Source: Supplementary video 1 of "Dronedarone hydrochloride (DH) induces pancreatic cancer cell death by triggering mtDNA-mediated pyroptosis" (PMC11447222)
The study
The authors treat cultured human pancreatic cancer cells, mainly the PANC-1 line, with DH, an approved antiarrhythmic drug, and study how it affects the cells and their mitochondria.

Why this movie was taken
It is the live-imaging part of the work on mitochondrial reactive oxygen species (ROS). PANC-1 cells in a 12-well plate were pre-loaded with MitoSOX, a probe for mitochondrial ROS (red, brighter when ROS rises), shown over a grey transmitted-light image of the cells. DH was added and imaging began immediately afterwards, at 37 °C with 5% CO2 on a Leica SP8 microscope. The methods give one image every 2 min over 12 h, but the file has only 41 frames, so the real time between frames is unsure. The DH dose for this movie is not stated (15 or 20 µM is used elsewhere). Single panel; no clock or scale bar is visible in the frames supplied.

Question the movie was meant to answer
Does the mitochondrial ROS signal change after DH is added, in which cells, and how does its timing relate to any change in the cells' appearance?

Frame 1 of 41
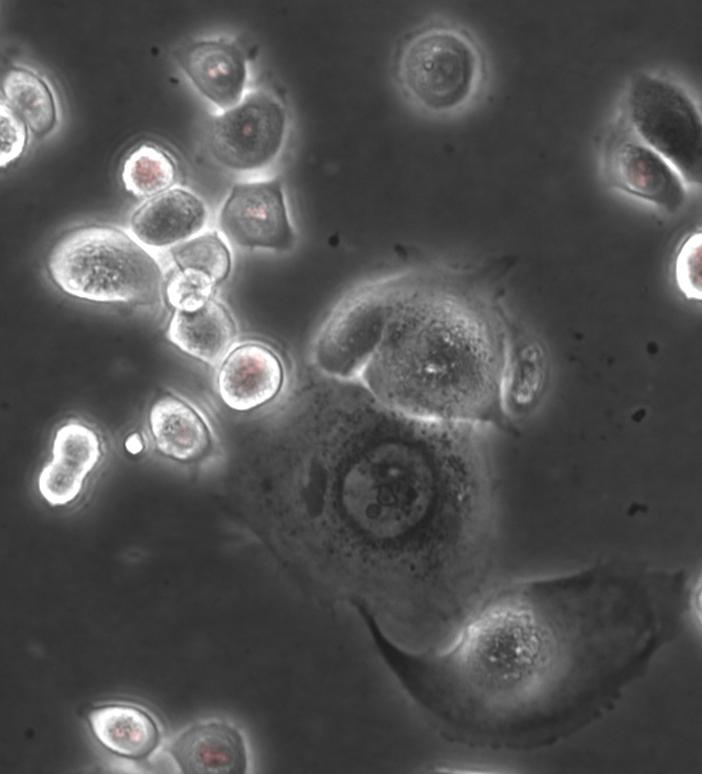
These PANC-1 cells are pancreatic carcinoma cells whose mitochondria leak some superoxide from the respiratory chain as they respire, which antioxidant enzymes such as SOD2 normally clear. MitoSOX is a cation drawn into mitochondria by their membrane potential, and its oxidised product fluoresces strongly once bound to nucleic acid. The signal therefore reports oxidation, but also depends on probe loading and on where the product ends up. The experiment asks whether DH tips this balance, and whether any rise precedes or follows visible damage.

DH has only just been added, so this is close to a baseline, though not a true pre-drug control. The population is already mixed: very large, thinly spread cells with broad lamellae and granular cytoplasm lie beside small, compact cells in contact with one another, and several cells are rounded and phase-bright. Those may be in mitosis, poorly attached or already stressed; the dumbbell-shaped pair could be finishing division. MitoSOX is weak and confined to a subset, mainly compact and rounded cells, while the giant cells show none visible. In some flatter cells it forms small central spots, perhaps nucleolar product rather than a mitochondrial network. Most cells keep intact outlines, without widespread blebbing.

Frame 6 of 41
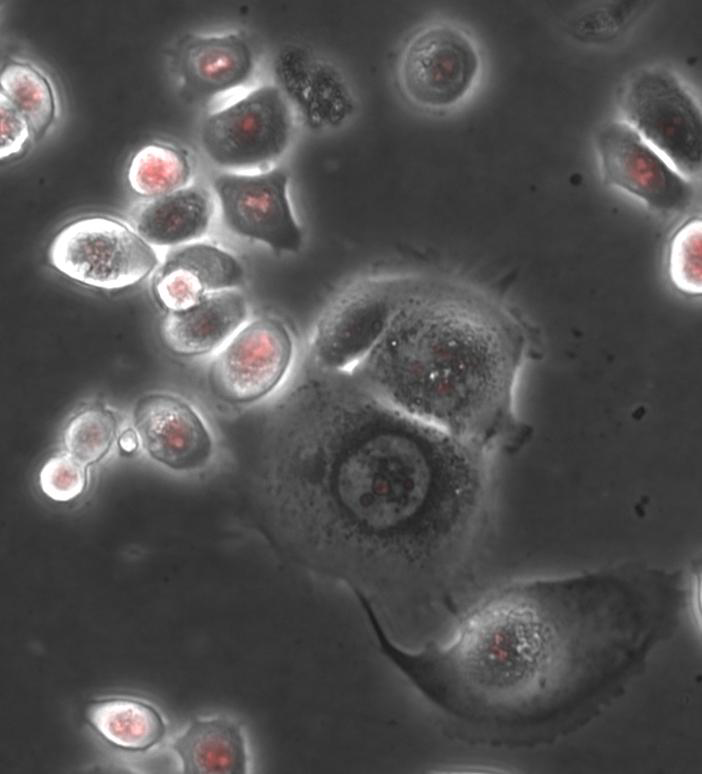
The PANC-1 cells are accumulating oxidised MitoSOX almost population-wide while still looking alive. The signal climbs gradually, first in compact and rounded cells that were already positive, then as faint spots in previously dark ones: the isolated spread cell by frames 3-4, the giant neighbour by frame 5 and the largest cell at frame 6. In the largest cell a spot coincides with a nucleolus-like body inside the clear nucleus, strengthening the idea that much of the product is bound to nucleolar nucleic acid.

DH-driven superoxide leak from the respiratory chain would fit, but so would ordinary probe oxidation, light exposure, or falling membrane potential releasing product to the nucleus; without an untreated control these cannot be separated. Brighter compact cells may partly reflect their thickness.

Visible damage is not keeping pace. The dumbbell pair narrows at its waist into two bodies that stay joined by a neck, one flattening, consistent with a division that has furrowed but not yet separated, and a rounded positive cell spreads. One large oval cell becomes more phase-bright, and a small irregular cell rounds up as its signal appears, possibly early stress.

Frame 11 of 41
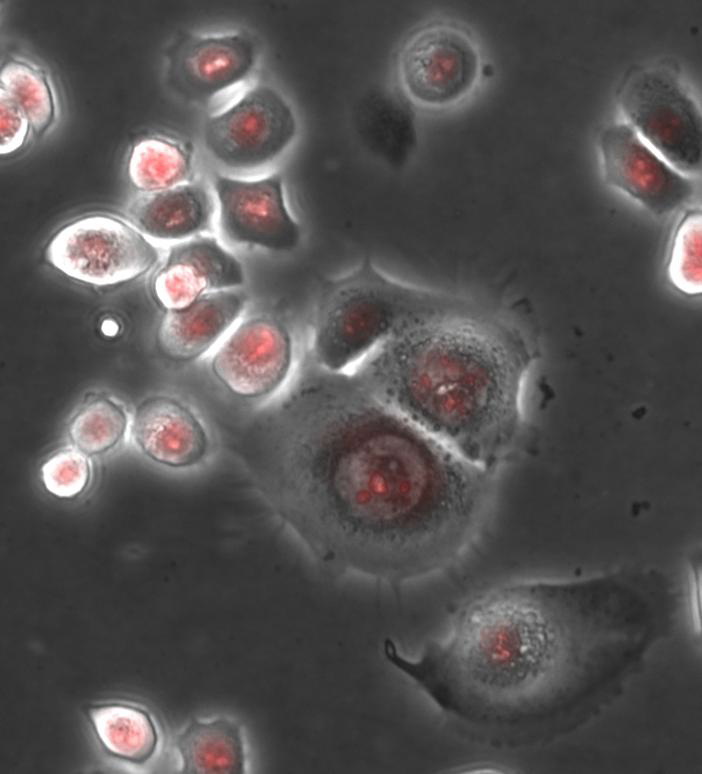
The giant PANC-1 cells now catch up in MitoSOX signal and begin to lose their spread shape. In the largest cell, the nucleoli brighten first; then, from frames 8-9, a haze appears over the nucleoplasm and in the cytoplasm beside the nucleus, and both strengthen together. Mitochondria often crowd around the nucleus, so local superoxide production is plausible, but the simultaneous nucleoplasmic rise fits product escaping mitochondria and binding DNA and RNA. Nucleolar signal coming first does not exclude mitochondrial oxidation, because DNA binding raises MitoSOX-product fluorescence more than twentyfold in solution [PMC6278870].

As the haze appears, the giant cells' thin lamellae draw inward, leaving fine retraction fibres and concave edges held at a few anchor points. The neighbouring spread cell's tail comes free and curls back while its own signal is still confined to central spots. Probably adhesions are weakening or actomyosin tension is rising; ROS, energy shortage or another DH effect could be responsible. Nucleolar brightening precedes the clearest retraction, but order alone does not prove cause.

Compact cells gain about as much signal as the giants but, starting higher, change less in proportion, and they largely keep their shape. No widespread blebbing or lysis is visible.

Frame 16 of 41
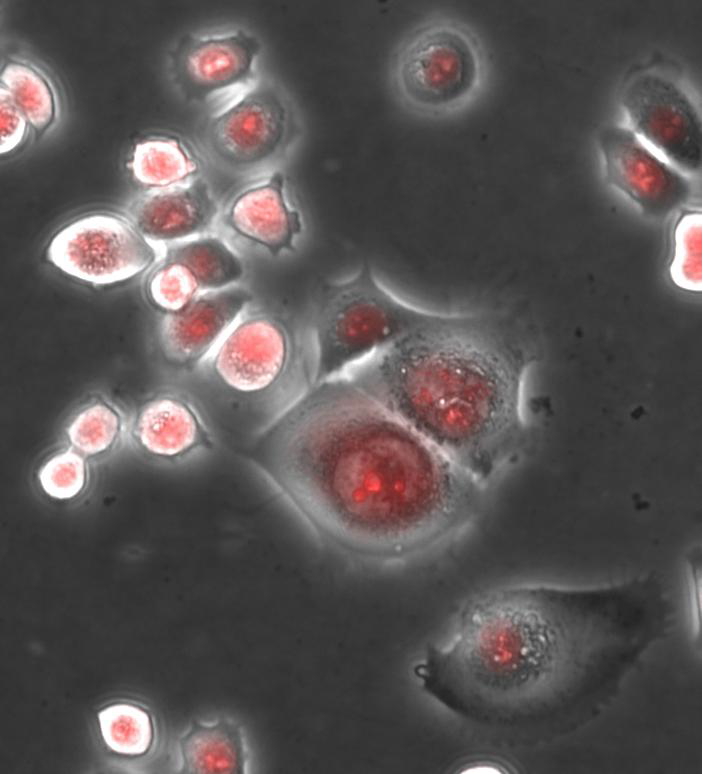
Contraction now reaches the compact PANC-1 cells, and MitoSOX product spreads through cells that had held it mostly in spots. The clearest case is a polygonal cell in the cluster: its signal strengthens and turns diffuse over frames 12-14 while it is still flat, then by frame 16 it has shrunk into a phase-bright body with spiky corners, pulling away from its neighbours. Several other compact cells round up too. Rounding thickens a cell and adds brightness, but here the rise begins before the main shape change.

In the largest cell, the perinuclear haze spreads outward, farther on one side, as the margin smooths and most retraction fibres disappear. Wider superoxide production would fit, as would mitochondrial depolarisation releasing product to bind RNA throughout the cytoplasm. Its giant neighbour brightens mainly over the nucleus.

The responses remain uncoupled in places: the isolated spread cell retracts its tail with only central signal, and the pair in contact barely changes. No lysis is evident.

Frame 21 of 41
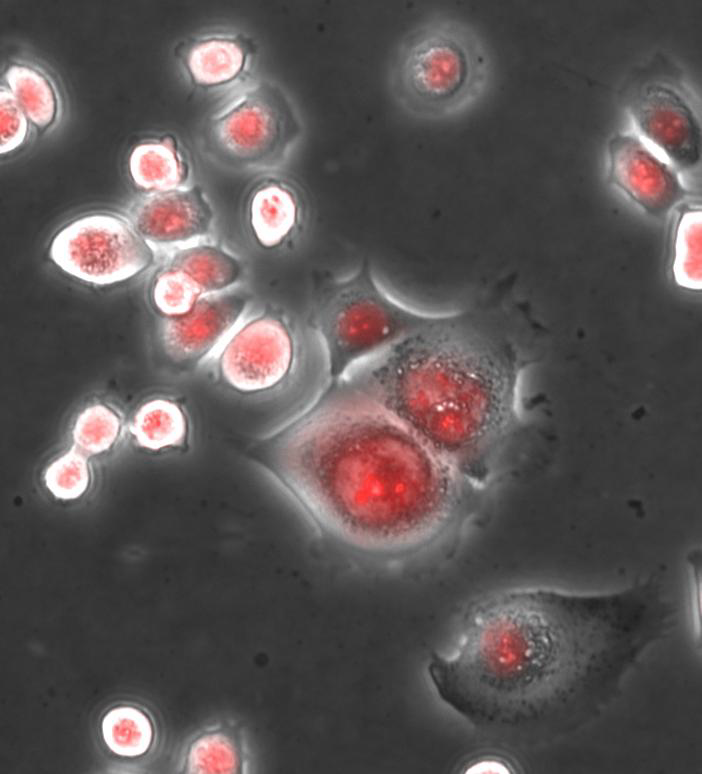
The first PANC-1 cells move from contraction to shrinkage with blebbing, while others start along the same path. The polygonal cell described earlier loses its spiky anchors and collapses into a small, phase-bright oval, pushing out short-lived blebs around frames 18 and 20. A small cell at the cluster's edge also blebs. Blebs form where cortical tension pushes membrane off the actin cortex, so this could be early apoptosis, but without a caspase or permeability marker the death route is unknown. The shrunken cell's MitoSOX pattern looks patchy, but its bright phase image saturates the overlay, so neither chromatin condensation nor a fall in product can be read from it.

The uppermost cluster cell repeats the order: its signal turns diffuse, then it contracts by frame 21.

In the largest cell, product now reaches much of the cytoplasm and nucleoplasm. Nucleoli stand out less, partly because they are reaching the display limit while the nucleoplasm still rises, consistent with continued oxidation or redistribution. Its giant neighbour retracts on its free side, leaving thin remnants behind. The dumbbell pair draws apart but keeps a product-filled bridge, so its division has not separated the two bodies. The contacting pair still changes little, so sensitivity varies between cells.

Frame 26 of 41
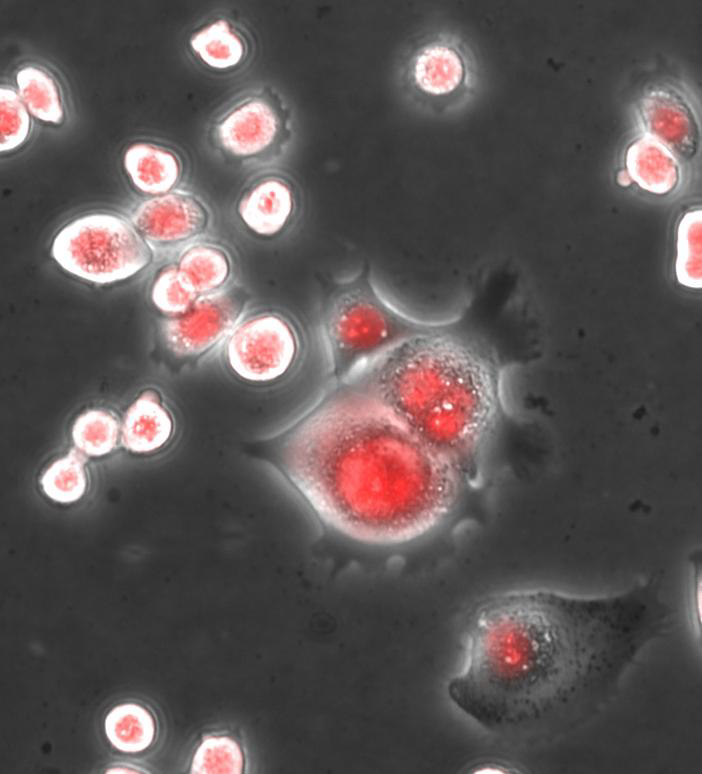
Contraction now reaches PANC-1 cells that had lagged, and blebbing spreads among those already shrunken. In the contacting pair, the lower cell's MitoSOX signal, which has been rising steadily, turns diffuse around frame 22 as its margin begins to draw in; it then rounds and carries a small bleb by frame 26, as its partner draws in. Their earlier stability was therefore at least partly delay. In the isolated round cell the signal keeps rising through frame 24 before the body turns phase-bright in frames 25-26, so here too accumulation comes before rounding, although its thin skirt is already withdrawing.

The collapsed polygonal cell, the uppermost cell and two small cells put out blebs that shift or retract between frames. Such activity suggests actomyosin, and thus some ATP supply, still works, favouring a regulated process over immediate lysis, though not proving it.

In the largest cell, nucleoli merge into a bright nucleus, probably as product goes on binding DNA, though the nucleoli are already at the display limit. Along its lower edge, small domes without visible product swell slowly at fixed places in the thin lamella, between the anchors; they are unlike the shifting, product-filled blebs elsewhere and probably mark lamella lifting off the substrate. Its giant neighbour leaves thin, dark, flattened patches as it retracts. The isolated spread cell remains positive mainly centrally while its outline keeps shrinking.

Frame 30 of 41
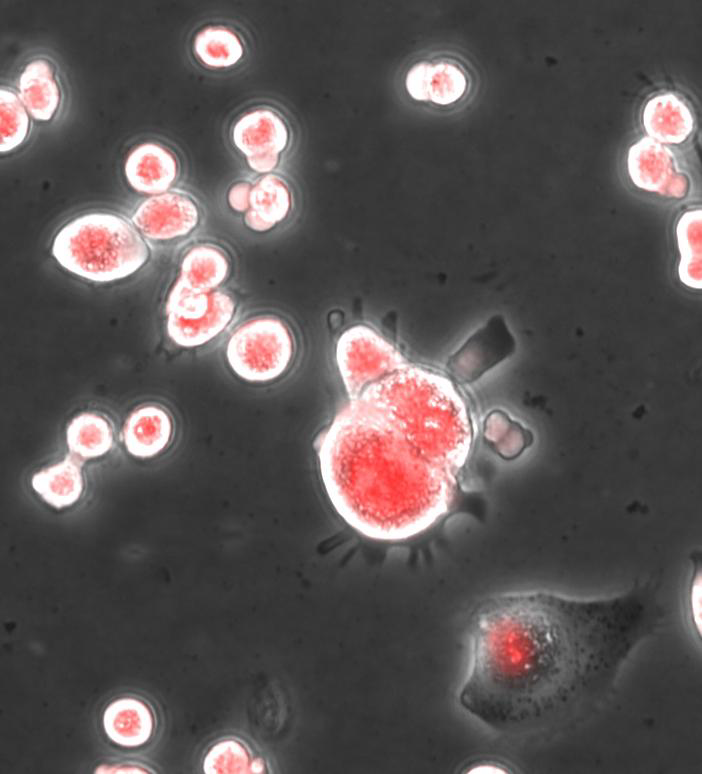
The three touching PANC-1 cells that include the giants now lose their grip almost together. Their margins creep inward until frame 28; by frame 29 all three have pulled into thick, phase-bright bodies, leaving fibres, a thin dark flap and a lobed fragment; faint MitoSOX product shows in the fragment at once and in the flap by frame 30. After such slow signal build-up, the sudden collapse suggests a threshold: contractile tension probably outgrew weakening adhesions, and one cell's release may have unloaded its neighbours. In apoptotic fibroblasts, caspase-cleaved ROCK1 is needed for such forceful contraction [PMC8087448], but it is not tested here.

In the largest cell, cytoplasmic product clearly preceded collapse. In the giant neighbour, signal stays mainly over two nucleus-like areas until frame 28 and fills the body as it contracts, so thickening could explain much of that change.

The upper cell of the contacting pair rounds fully, and the isolated round cell now blebs. Elsewhere, large blebs carry diffuse product and change sides between frames, consistent with cytoplasmic RNA binding and a still-active cortex. The isolated spread cell has not rounded, but it is no longer stable: it has lost roughly two fifths of its early spread area by gradual retraction, while its signal is still central.

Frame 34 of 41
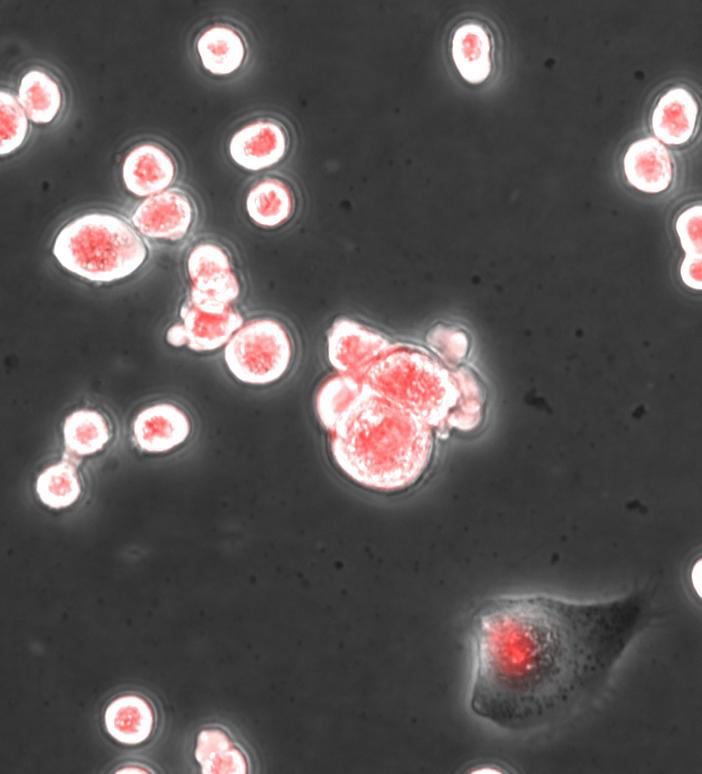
The giant PANC-1 cells now enter the vigorous blebbing that smaller cells showed earlier, and shrink as they do. In the largest cell, a broad bleb swells on one flank in frames 31-32, is gone by frame 33 as another bulges from the opposite side, and that one vanishes by frame 34 as the first flank bulges again. Such reversals suggest a pressurised cell whose actin cortex breaks and reassembles, so it probably still has ATP. The blebs are smooth and carry faint MitoSOX product, whereas granules stay in the body, supporting product outside mitochondria. The phase-bright body saturates the overlay, so its weaker-looking centre is not evidence of lost signal.

Most fibres disappear. The lobed fragment rejoins the upper giant by frames 32-33, and the flat flap, now holding product, narrows to a stalked lobe and is drawn in against the cell by frame 34. These were therefore probably still tethered pieces of lamella being reeled in rather than shed debris.

Several small cells go the other way, losing large blebs and becoming smooth ovals. Their cortex may be quieting or only pausing between blebs; they remain phase-bright, without obvious lysis. The isolated spread cell has shrunk to about half its early area without rounding, so central signal accompanies slow retraction here, not prompt collapse.

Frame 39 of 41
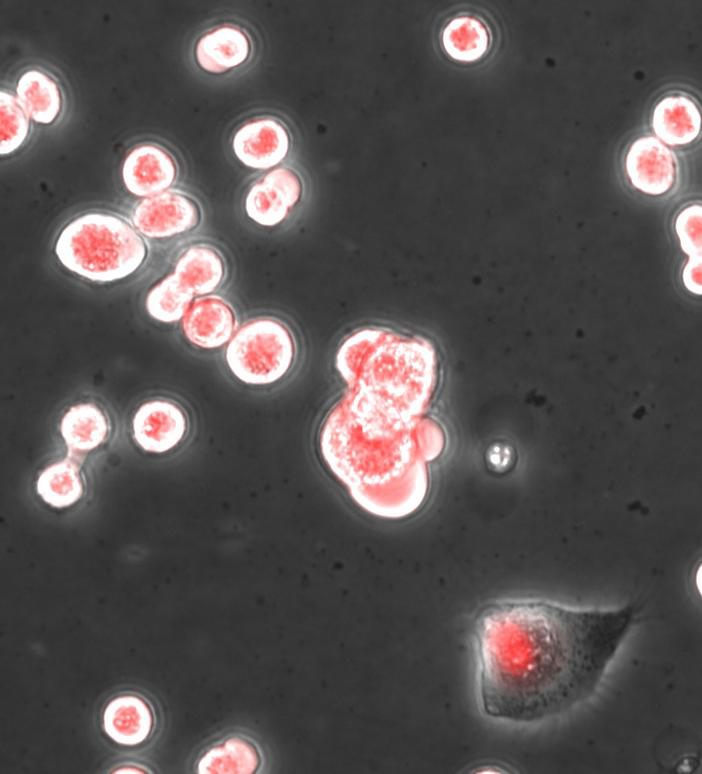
The giant PANC-1 cells reach their most violent blebbing, with the cortex still failing and recovering. The lower giant in the cluster throws out a huge crescent at frame 35, has pulled it back by 36, then bulges again on shifting sides through frame 39; further cycles could pass unseen between frames. These blebs are smooth and diffusely MitoSOX-positive, while granular contents stay behind a sharp boundary, probably the old cortex and cytoskeleton sieving organelles while soluble or RNA-bound product flows through. Retracting so large a bleb suggests ATP and actomyosin still work.

Small cells vary. One that was smooth at frame 34 pushes out a bleb at 35 that persists to 39, and the uppermost cell bulges from 37, so a smooth outline does not mean the cell is spent. Persistent blebs may reflect weak cortical repair. The lower chain cell, by contrast, carries blebs through frame 38 and is smooth at 39.

The isolated spread cell continues its long retraction to about two fifths of its early area, with fine fibres along the withdrawn edge. Its central signal becomes stronger, broader and more even, so in this cell product spreads well after the margin began to withdraw.

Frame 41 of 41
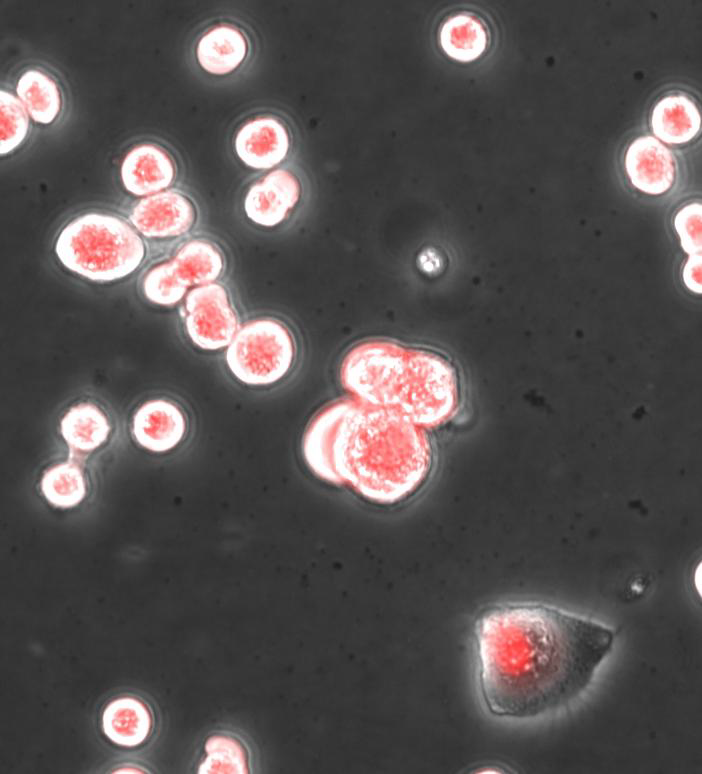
The last spread PANC-1 cell is now losing its remaining grip, while the collapsed giants remain mechanically active. In the isolated cell, strong central MitoSOX signal and a fainter surrounding haze were present before its remaining pointed end shortened and blunted in frames 40-41, but its margin had been withdrawing since its tail came free near frame 9. It now covers about a third of its early area and still has not rounded, so it is a slow case, not a late starter.

The lower giant reabsorbs its crescent bleb by frame 40 and throws another from the opposite flank by 41, so cortical repair probably still consumes ATP. The lower chain cell, smooth at frame 39, blebs again at 40, and the uppermost cell's bulge largely merges back into a round outline by 41. The dumbbell pair ends still joined by its bridge.

Overall, MitoSOX signal rises in nearly all cells and usually becomes diffuse before rounding and blebbing, with no obvious lysis; lamellar retraction overlaps it in the giants and precedes the spread of signal in the isolated cell. That fits mitochondrial ROS acting upstream of rounding, but depolarisation, probe redistribution and thickening remain alternatives, and without controls causation by DH or ROS is unproven.

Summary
Respiring mitochondria leak superoxide, which antioxidant enzymes normally clear. MitoSOX enters along the membrane potential, and its oxidised product fluoresces when bound to nucleic acid, so the signal reflects oxidation, loading and redistribution. At frame 1, just after DH addition, PANC-1 cells show weak signal in a subset, mainly compact and rounded cells. By frames 6-11 nearly all are positive, with product concentrated in nucleolus-like spots, and from frames 8-9 the largest cell gains a haze over and around its nucleus as its lamellae start retracting. From frames 12-26 signal spreads through many compact cells, which contract, round and bleb. Total signal rises smoothly to about frame 25 and stays near that level to 28; afterwards bright, thick cells saturate the overlay, so its level cannot be followed. The giant cluster holds on until frame 28, collapses at frame 29, reels in tethered lamella, then blebs vigorously from frames 31-41. The isolated spread cell retracts slowly from about frame 9 to a third of its early area without rounding. Adhesion is probably failing against contractile tension, while reversible blebs suggest a cortex still supplied with ATP. No lysis is obvious. Frame spacing is uncertain: 41 frames would last about 80 min at 2 min each, or 12 h at about 18 min each.

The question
The movie answers partly. MitoSOX signal clearly rises after DH addition in nearly all visible cells, compact ones first and giants later (frames 1, 6 and 11). Where the order is resolvable, the rise begins before rounding: in the polygonal cell (frames 12-16), the lower cell of the contacting pair (21-26), the isolated round cell (to 24, rounding 25-27) and the largest cell (haze from 8-9, collapse at 29). Retraction of thin lamellae is not so clearly later: it coincides with the haze in the largest cell, and in the isolated spread cell the tail withdraws while signal is still confined to central spots. In the giant neighbour, thickening during contraction confuses the order. Other work with vehicle controls reports that dronedarone raises MitoSOX signal and lowers mitochondrial membrane potential in pancreatic cancer cells [PMC13101247], which supports both a drug effect and probe redistribution. Without untreated, light-exposure or antioxidant controls, this movie cannot show that DH caused the rise, that the product remained mitochondrial, or that ROS caused the collapse.

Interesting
First, product appears early in nucleolus-like bodies, then fills nucleus and cytoplasm together in the largest cell (frames 6-26). I am fairly confident of the pattern; it could mean mitochondrial depolarisation releases product to RNA and DNA. Co-imaging TMRM and a nucleolar marker, with HPLC for the superoxide-specific product, would test this.

Second, the giants collapse late and almost together (frames 28-29), while the isolated spread cell shrinks gradually and never rounds. Greater adhesion could delay release, and contact could couple it mechanically. The timing is clear, the cause speculative, from few cells. Micropatterned single cells and pairs, with traction-force imaging and DNA-content staining, would separate size, ploidy and contact.

Third, the lower giant extrudes smooth, MitoSOX-positive blebs that exclude granules and reverse sides (frames 31-41). This probably reflects active cortical repair; I am confident of the reversals, much less of the death route. In apoptotic fibroblasts, caspase-cleaved ROCK1 is needed for forceful contraction and blebbing [PMC8087448], yet in dronedarone-treated pancreatic cancer cells a ferroptosis inhibitor best restored viability [PMC13101247]. Actin and ATP reporters, caspase, lipid-peroxidation and permeability dyes, and ROCK, caspase or ferroptosis inhibitors would separate these.

